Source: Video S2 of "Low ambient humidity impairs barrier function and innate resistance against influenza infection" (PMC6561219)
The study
The authors keep Mx1 congenic mice (C57BL/6 carrying a functional Mx1 allele) in chambers at low (10-20%) or normal (50%) relative humidity, at 20 °C, and test how humidity affects their response to influenza A virus, including mucociliary clearance in the airway.

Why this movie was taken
It is the 50% humidity condition of the clearance assay; companion movies show 10% humidity and a dead-tissue control. File order points to this condition; nothing printed in the frames confirms it. A wild-type Mx1 mouse was kept at 50% humidity for 7 days. The excised trachea was cut open, mounted with cilia facing the coverslip, and covered with 0.2 µm crimson fluorescent beads in PBS. Confocal imaging was at 100 frames per second, within 5 min of excision, focused about 1 µm above the tissue surface. Single panel: bright spots are presumably beads; coloured circles and lines appear to be tracking overlays, with colours probably only distinguishing tracks. Playback speed, duration and scale are not given.

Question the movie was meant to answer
How do particles move over the tracheal surface, in what directions and how fast?

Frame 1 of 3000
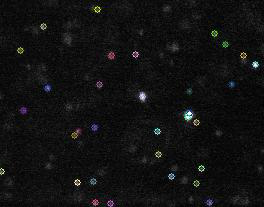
The opened trachea is lined by multiciliated cells interspersed with secretory cells, none of them labelled here. In living mouse airway each multiciliated cell carries hundreds of motile cilia, in which dynein slides microtubules against one another to drive an asymmetric stroke. In excised mouse trachea the rate is about 9-10 beats per second at rest (PMC2654158, PMC8008965), rising to about 17-23 when stimulated (PMC2654158). Planar polarity aligns the strokes, so neighbouring cells together push fluid and mucus toward the larynx, carrying inhaled particles and virus away from the lung.

The beads are passive tracers of that flow. PBS covers the tissue and probably dilutes the mucus, so the assay mainly tests ciliary propulsion after a week at 50% humidity, rather than transport of an intact mucus blanket. With focus about 1 µm above the surface, the beads sample fluid close to the cilia. Coordinated beating should give them a shared heading; without it, Brownian jitter or bulk drift would dominate.

At this instant the beads are dispersed over the epithelium, some compact and others dim and diffuse, probably lying above or below the focal plane. A few much brighter spots may be clumps or beads caught on mucus or cilia. The tracking circles have no trails yet, so one frame cannot tell whether the cilia are moving fluid, in which direction, or how fast.

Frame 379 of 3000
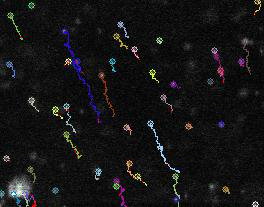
The epithelium appears to be driving fluid in one sustained direction, as expected if planar-polarised cilia beat with aligned effective strokes. Nearly all followed beads leave roughly parallel trails and share a heading, with no vortex or opposing stream, and the mean pace is the same on both sides and in the centre. That heading is presumably toward the larynx, although the tissue's orientation is not given.

Progress is steady, about 22% of the field's height per 84 frames. Bright clumps and small beads advance at similar rates, and one clump crosses half the field before leaving. This corrects my suggestion that the bright spots might be caught on mucus or cilia; those followed were free to move. A much larger diffuse body, probably a bead aggregate or shed material, enters at the trailing edge after about frame 330. Short trails mostly reflect beads newly detected or lost from focus, so they need not mean weak beating.

The jagged paths look mainly Brownian: the beads scatter about as much across the stream as along it. Random motion cannot explain the common heading. Bulk PBS drift could, but in the companion dead-tissue control beads jitter as strongly with a net drift only about 4% of this speed, so live, beating cilia are the likelier cause.

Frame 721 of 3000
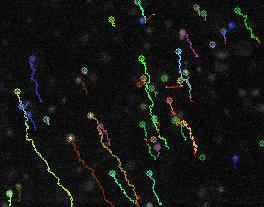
The epithelium keeps the fluid moving the same way and at the same pace as earlier, as expected if the cilia are still beating together. Several long-tracked beads rise about a sixth of the field's height per 57 frames. The large diffuse body, followed over 120 frames, keeps nearly this pace, about 33% of the field's height, and slides out at the side near frame 490. A body that size diffuses little, so its progress reports the stream itself. If the movie keeps every acquired frame, this interval lasts about 3.4 s, or some 35-70 beats at typical mouse rates. That would be enough to average single strokes into smooth transport, though individual beats cannot be resolved here.

Some beads first drift obliquely and then turn onto a steeper course with little overall change in speed. Averaged over all followed beads, however, the heading swings by only a few degrees, so these bends are not a turn of the whole flow. Diffusion scatters each bead sideways about as much as lengthways and is probably enough to bend single paths. The abrupt straight sideways segments are probably tracking mislinks, so they do not argue for cross-currents.

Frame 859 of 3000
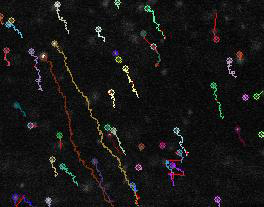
The cilia-lined surface still appears to carry fluid along the same heading at an unchanged mean rate, about 22% of the field's height per 84 frames. The two longest-followed beads cross about 35% and 40% of the field's height in 138 frames, close to their earlier rate. If no frames were dropped, that is about 1.4 s, or roughly 14-28 beats at typical mouse rates.

Single beads speed up and slow down over spans of about 23 frames, some briefly to half speed, but they do so at different times. Averaged over all followed beads, the pace in each span stays within about 10% of its mean, so there is no sign of a shared pause in ciliary drive. Over 23 frames, diffusion alone should shift a 0.2 µm bead by roughly a quarter of the distance the flow carries it, which accounts for most of this unevenness.

The two long-followed beads also roughly halve their separation: one climbs steeply, then turns oblique, while its neighbour stays oblique throughout. That change is about what two independently diffusing beads would show over 138 frames, so it needs no difference in stroke direction between nearby cells.

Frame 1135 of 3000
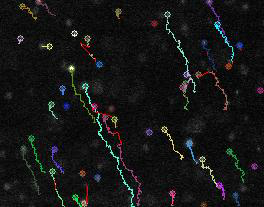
The epithelium still appears to push fluid along the established heading at a notably even rate. One newly followed bead advances about 13% of the field's height in each of three successive 46-frame spans, roughly 39% in 138 frames, slightly ahead of the average bead. A bead on the far side of the field and a bright clump keep nearly the same pace, and the mean over all followed beads is within about 5% of its earlier value. Steady output fits many cilia beating out of phase, whose strokes average out.

The bright clump starts as a haze and sharpens as it travels, so it is probably changing depth, yet its speed varies little. This gives little sign of steep shear, at least within this thin layer. Neighbouring beads turn steeper or more oblique at different moments, as Brownian wander would produce, with no turn shared by the field. Such even flow alone would also fit a bulk current, although dead tissue in the companion control shows almost none.

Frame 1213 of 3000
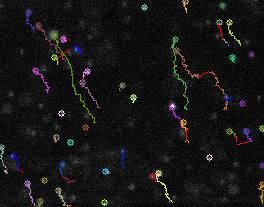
The epithelium still appears to carry fluid along the established heading, but transport is briefly uneven from side to side. Averaged over all followed beads the pace is almost unchanged, about 21% of the field's height per 84 frames. On the side carrying the bright clump, however, beads run at about three-quarters of the pace measured across the centre and far side. The clump itself advances about 16% of the field's height in 78 frames, roughly three-quarters of its earlier rate. One bead keeps the full pace, about 22%, and overtakes a neighbour that covers only about 12%. Uneven frame timing or a tissue shift would affect all beads alike, so neither alone explains this spread.

Patchy ciliary drive, with cells on one side beating more slowly or less effectively for a time, could produce it. Brownian motion contributes to single beads: in water it would displace a 0.2 µm bead by about 2 µm along each axis in 0.78 s. It should average out over the many tracers on that side, so it explains the regional lag less well. The clump blurs near the end, probably by leaving the focal plane, yet its pace hardly changes, again giving little sign of steep shear. No bead clearly shows sustained backward transport.

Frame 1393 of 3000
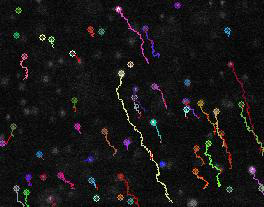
The epithelium still appears to sustain net transport along the established heading, with the earlier rate now uniform across the field again. One continuously followed bead advances about 48% of the field's height in 180 frames, close to the mean over all beads. A bright clump, probably the same one despite being re-identified by the tracker, covers about 47% but sets out more obliquely. The side that lagged at frame 1213 has caught up, so that lag was not a lasting decline. If no frames were dropped, the interval is 1.8 s, or about 18-36 beats at typical mouse rates.

The clump speeds up roughly twofold between frames 1273 and 1333, while the average over all followed beads rises by only about 10% above the preceding 60 frames. Some beads slow between frames 1243 and 1273, yet others keep full speed, so a field-wide pause does not fit. The clump's change is thus mostly its own: a shift in its distance from the cilia, tracking error and some diffusion are all possible, and a very local change in ciliary drive cannot be told from these.

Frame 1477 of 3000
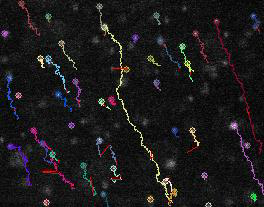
The cilia still appear to move fluid along the established heading, and the long-term rate is holding. Three widely separated tracers (the longest-followed bead, one near the far side and a bright clump) each advance about 21-22% of the field's height in 84 frames, matching the previous interval. At full frame rate that is 0.84 s, or roughly 8-17 beats at typical mouse rates.

Over shorter spans they fall out of step. The clump and the far-side bead slow to about half between frames 1407 and 1421 while the longest-followed bead keeps full pace; that bead then slows between 1435 and 1463 and recovers. A field-wide pause does not fit. Of two neighbours on the opposite side, one keeps pace obliquely, whereas the other nearly stops climbing after frame 1449 and turns sideways.

Local, fluctuating ciliary drive could explain this, but diffusion may dominate for single beads over so few frames. Bulk drift still cannot be excluded.

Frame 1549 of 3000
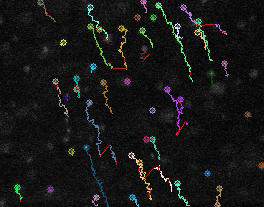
The epithelium appears to sustain transport along the established heading at close to the long-term rate, without a shared pause. One bead followed throughout advances about 20% of the field's height in 72 frames, and five others followed for most of the interval cover about 15-21%. At full frame rate this is 0.72 s, or roughly 7-14 typical beats.

Some beads do slow or nearly stall between frames 1489 and 1513 and then recover, and the bright clump slows before its track ends. Others keep full pace, and the average over all followed beads falls by only about 5%, within its error. Over a span this short, diffusion shifts a bead by roughly a quarter of the distance the flow carries it, so a few beads lagging together are expected by chance. A collective dip in ciliary drive is therefore not supported here.

One bead wanders sideways and back while still advancing, again probably by diffusion. Smooth transport under such jitter fits the summed output of many cilia, although a steady current would average out the same way.

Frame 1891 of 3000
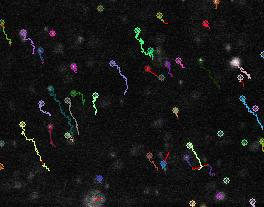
The epithelium appears to sustain transport along the established heading for another 342 frames (3.4 s at full frame rate, or about 34-68 typical beats), with no reversal or vortex. The longest-followed beads advance about 37-40% of the field's height in 171 frames, somewhat below the roughly 45-48% expected from earlier rates. Other beads keep the earlier pace, however, so a general decline in ciliary output is not established.

Local contrast is stronger: between frames 1663 and 1720, one bead climbs about 19% of the field's height while a close neighbour climbs about 7%. Several tracers cover 14-18% between 1777 and 1834, whereas those followed afterward cover about 9-14%, including a bright clump at about 13%. Uneven ciliary drive or different bead heights could contribute, but diffusion may explain much of the small-bead spread.

A large diffuse body has entered at the trailing edge, probably an out-of-focus bead aggregate or shed material. Bulk drift remains possible.

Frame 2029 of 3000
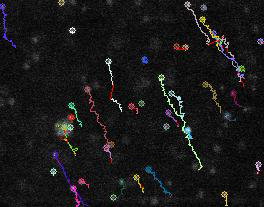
The epithelium appears to sustain net transport along the established heading, and the large diffuse body now serves as a good flow marker. It should diffuse far less than a 0.2 µm bead, and it advances smoothly by about 35% of the field's height in 138 frames. A small bead followed throughout covers about 33% in uneven steps. Both match the mean of all followed beads and the earlier rate. The body's smoothness suggests that most of the small-bead jitter is diffusion or localisation error superimposed on a steady stream.

On the body's far side, that bead, the bright clump and another bead slow at frames 1914-1937 and again at 1960-1983. When every followed bead there is counted, neither dip stands out, and the two sides and the centre have the same pace over the interval. The coincidence of a few tracers is thus better explained by diffusion than by groups of cilia fluctuating independently. An even stream carrying large and small bodies alike fits many cilia contributing together; it does not by itself separate them from a bulk current.

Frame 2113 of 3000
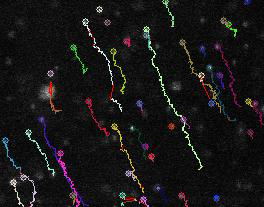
The epithelium appears to maintain net transport along the established heading, at an unchanged mean rate of about 21% of the field's height per 84 frames. The large diffuse body has slowed: it covers about 18% in these 84 frames, where its previous rate predicted roughly 21%. Small beads followed throughout cover about 16-26%, the slowest and several others near the body, the fastest in the centre.

This could look like a gradient of ciliary drive from one side to the other. When all beads are counted, including those followed only briefly, the centre is slightly fast while the far side is as slow as the side with the body, so no one-way gradient emerges. Diffusion alone gives a spread of about 3% of the field's height over 84 frames, close to what the small beads show. The body diffuses too little for that, so its slowing may reflect weaker drive beneath it or a change in its height above the cilia.

The straight segment running ahead of the body is probably a mislink to a nearby bead, rather than a burst of transport.

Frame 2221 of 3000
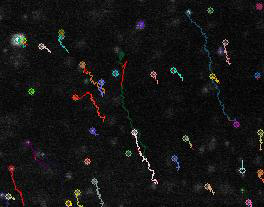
The epithelium appears to keep net transport on the established heading, but the whole stream is now mildly slower. Averaged over all followed beads, the pace falls to about 19% of the field's height per 84 frames, roughly an eighth below the earlier rate, with no clear difference between the sides. The large diffuse body is slow too at first, covering about 10% in 54 frames. At full frame rate the interval is 1.1 s, or about 11-22 typical beats, so the dip is too long to be a single stroke. Slightly weaker ciliary drive could explain it, as could a small change in the height of the focal plane or of the fluid layer.

The body then speeds up by about half, to 15% over the second 54 frames, while the mean of the small beads stays low. Because its neighbours do not speed up with it on average, the change is probably the body's own, for example a shift in its height above the cilia; it looks brighter and more compact by the end. Single beads also quicken or slow over spans of 18 frames, in step with neither one another nor the body, as diffusion would make them. A small bead followed throughout on the far side still covers about 27%. Abrupt sideways or straight segments are probably mislinks.

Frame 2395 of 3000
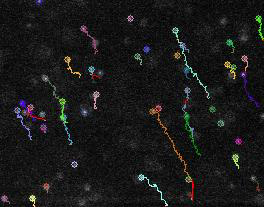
The epithelium still appears to drive net transport along the established heading, with a modest dip followed by recovery. The large body keeps the faster pace I described, advancing about 16% of the field's height in 58 frames before leaving, so its speed-up was more than a brief burst.

Between frames 2279 and 2308, most small beads followed cover only about 3-6%. From 2337 to 2395, several separated beads manage about 17-18% in 58 frames, near the earlier long-term rate. Returning to that rate argues against lasting ciliary fatigue at this point, about 1.7 s after the last note if no frames were dropped.

Close neighbours still diverge: during the dip one bead covers about 3% while another beside it covers 7%, probably through diffusion. A dim tracer moves obliquely, then turns smoothly onto the common course; local ciliary steering or a depth change could explain this. Bulk drift remains possible.

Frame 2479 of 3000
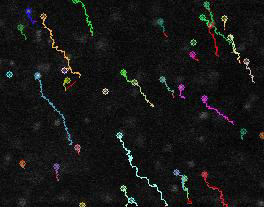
The epithelium appears to hold net transport on the established heading at close to the long-term rate. Three small-to-bright tracers followed throughout each advance about 20-21% of the field's height in 84 frames, matching the mean of all followed beads. The recovery I noted at frame 2395 has therefore lasted another 0.84 s at full frame rate, or roughly 8-17 typical beats, with no sign of ciliary fatigue.

Between frames 2409 and 2423, several beads on one side slow to about half, while two across the field nearly keep pace; another bead nearly stalls only later, at 2423-2437. So few tracers over 14 frames cannot establish a regional dip in ciliary drive, because diffusion alone shifts each by about a third of its advance in that time. By 2437-2479 the mean pace is full again. One distant bead covers just 12% overall, on an oblique course.

Two beads leave nearly the same spot within a few tens of frames, yet one goes steeply and the other obliquely before steepening. Fixed local stroke direction alone should not split them, whereas independent diffusion would.

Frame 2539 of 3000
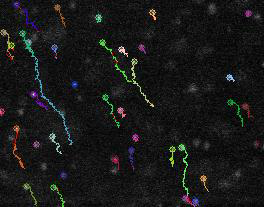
The epithelium appears to keep net transport on the established heading at close to the long-term rate. The longest-followed bead advances about 16% of the field's height in 60 frames, and one across the field about 15% in nearly even steps. At full frame rate that is 0.6 s, or roughly 6-12 typical beats, with no shared pause and no sign of ciliary fatigue.

The two tracers that left nearly the same spot keep diverging. The leading one covers about 14% obliquely, fastest mid-interval, while the follower climbs only about 10%, almost straight and in fits. Such irregularity suits diffusion.

A bright bead or clump runs obliquely beside, and parallel to, the stretch where the longest-followed bead had earlier taken the same slant. That could hint at a persistent local stroke direction, but two paths are few. When the beads passing through that part of the epithelium are averaged, their heading stays within a few degrees of the rest of the field, so the shared slant is probably mostly chance wander. The bright tracer has not yet shown the later steepening.

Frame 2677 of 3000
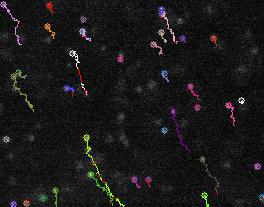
The epithelium appears to keep net transport on the established heading for another 1.38 s at full frame rate (about 14-28 typical beats), with no reversal or lasting loss of pace. The longest-followed bead covers about 17% of the field's height in its last 69 frames before leaving, matching the long-term rate. A newer bead covers about 28% in 92, whereas one across the field covers about 26% in 115.

That contrast peaks at frames 2608-2631: the newer bead and the bright tracer roughly double their pace while several central beads slow, so a field-wide pulse does not fit. The average over all followed beads does not change then, on either side or in the centre, beyond its error. Diffusion of individual beads, with some change in depth, is therefore a better explanation than patchy drive. One bead and its dim neighbour travel obliquely in parallel, but nearby beads in general do not share their deviations from the stream.

The diverging pair I described actually closed up as the follower turned oblique. The bright tracer steepened only well past the longest-followed bead's bend, as expected if such bends are wander rather than a fixed stroke direction there. Straight and sideways jumps are probably mislinks.

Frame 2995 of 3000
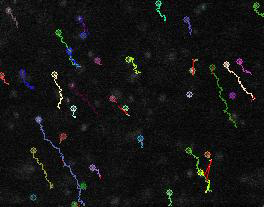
The epithelium appears to sustain net transport along the established heading almost to the end of the recording, at about 21% of the field's height per 84 frames. That is only about 5% below the pace in the opening frames, a loss too small to call ciliary fatigue. A bright tracer covers about 13%, then 15% of the field's height in the last two 53-frame spans, close to the long-term rate; another bead averages about 12% per span between frames 2783 and 2889.

Single beads still differ: from 2889 to 2942, one advances about 19% while two others cover only 9-10%. By 2942-2995, two neighbouring beads on the far side cover about 15% and 12%, the slower taking a more oblique course and closing on its neighbour. Diffusion spreads a bead by about 2.5% of the field's height in 53 frames, so it probably accounts for most of this; the average pace shows no strong difference between the sides.

At full frame rate the recording spans about 30 s, or roughly 300-600 typical beats. Persistent parallel flow fits planar-polarised, coordinated cilia after 50% humidity, without rapid fatigue. Dead tissue in the companion control shows jitter with almost no drift, which makes a bulk PBS current an unlikely cause, though each preparation could differ. Transport of intact mucus was not tested.

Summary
In living mouse trachea, dynein bends the motile cilia of multiciliated cells, and planar polarity aligns their strokes so that fluid moves toward the larynx. Here unlabelled cilia are inferred from passive beads in PBS about 1 µm above the surface. At frame 1 the beads show only positions; by frame 379 (about 3.8 s if no frames were dropped) nearly all followed tracers share one heading, and they keep it to frame 2995 (about 30 s).

The mean pace is about 21% of the field's height per 84 frames, nearly equal across the field when averaged over the movie and about 5-7% lower at the end than at the start. Departures are few: one side lags around 1135-1213, the whole stream slows by about an eighth over 2113-2221, and it dips by about a fifth at 2279-2308 before recovering. Two large diffuse bodies pass through, at about 330-490 and 1866-2290, at nearly the small beads' pace. I saw no vortex or reversal. Neighbouring beads often differ in pace and course, but they scatter almost equally along and across the stream, and the scatter grows steadily with time, as diffusion predicts.

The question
Direction is clear: tracers stream along one axis, and no bead followed for 30 frames or more went backward; the long parallel trails at frames 1135, 1891, 2395 and 2995 show this. Relative speed is also clear: about a quarter of the field's height per second along the main axis at 100 frames per second. Absolute speed needs the missing scale. If the beads diffuse as 0.2 µm spheres do in water, their scatter implies roughly 15-17 µm/s, less if the surface hinders them; published bead speeds in excised mouse trachea are about 39-47 µm/s (PMC2654158, PMC8008965), under different conditions. Anatomical direction needs the tissue's orientation.

The companions help. Dead tissue shows similar jitter with a net drift only about 4% of this flow, so live cilia, rather than bulk PBS drift, are the likely source here. The 10% movie shows net flow at about a third of this speed, with less aligned courses and about 7% of tracks going backward. That fits weaker clearance in dry air, but it is one movie per condition, with the same scale and frame rate assumed. Intact mucus transport was not tested.

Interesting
1. The stream slows mildly as a whole over 2113-2308, with its lowest point at 2279-2308, then recovers within about 0.3 s. Ciliary drive may fluctuate collectively; confidence is low, since frame timing, focus or tissue movement could mimic it. Simultaneous imaging of beating, with surface-fixed beads and frame timestamps, would test this.

2. Large bodies keep nearly the small beads' pace but move more smoothly. This suggests a thin, coherent moving layer, with most small-bead jitter from diffusion or localisation; confidence is moderate to high, as the scatter is nearly the same in both directions and in dead tissue. Mixed bead sizes tracked at several heights would measure shear.

3. Despite the bent single paths, the time-averaged heading varies by no more than about 3° from place to place. Stroke directions seem well aligned over this small field, or the fluid averages them out; confidence is moderate. Staining basal feet in the same tissue, and mapping flow over a larger area, would test it.

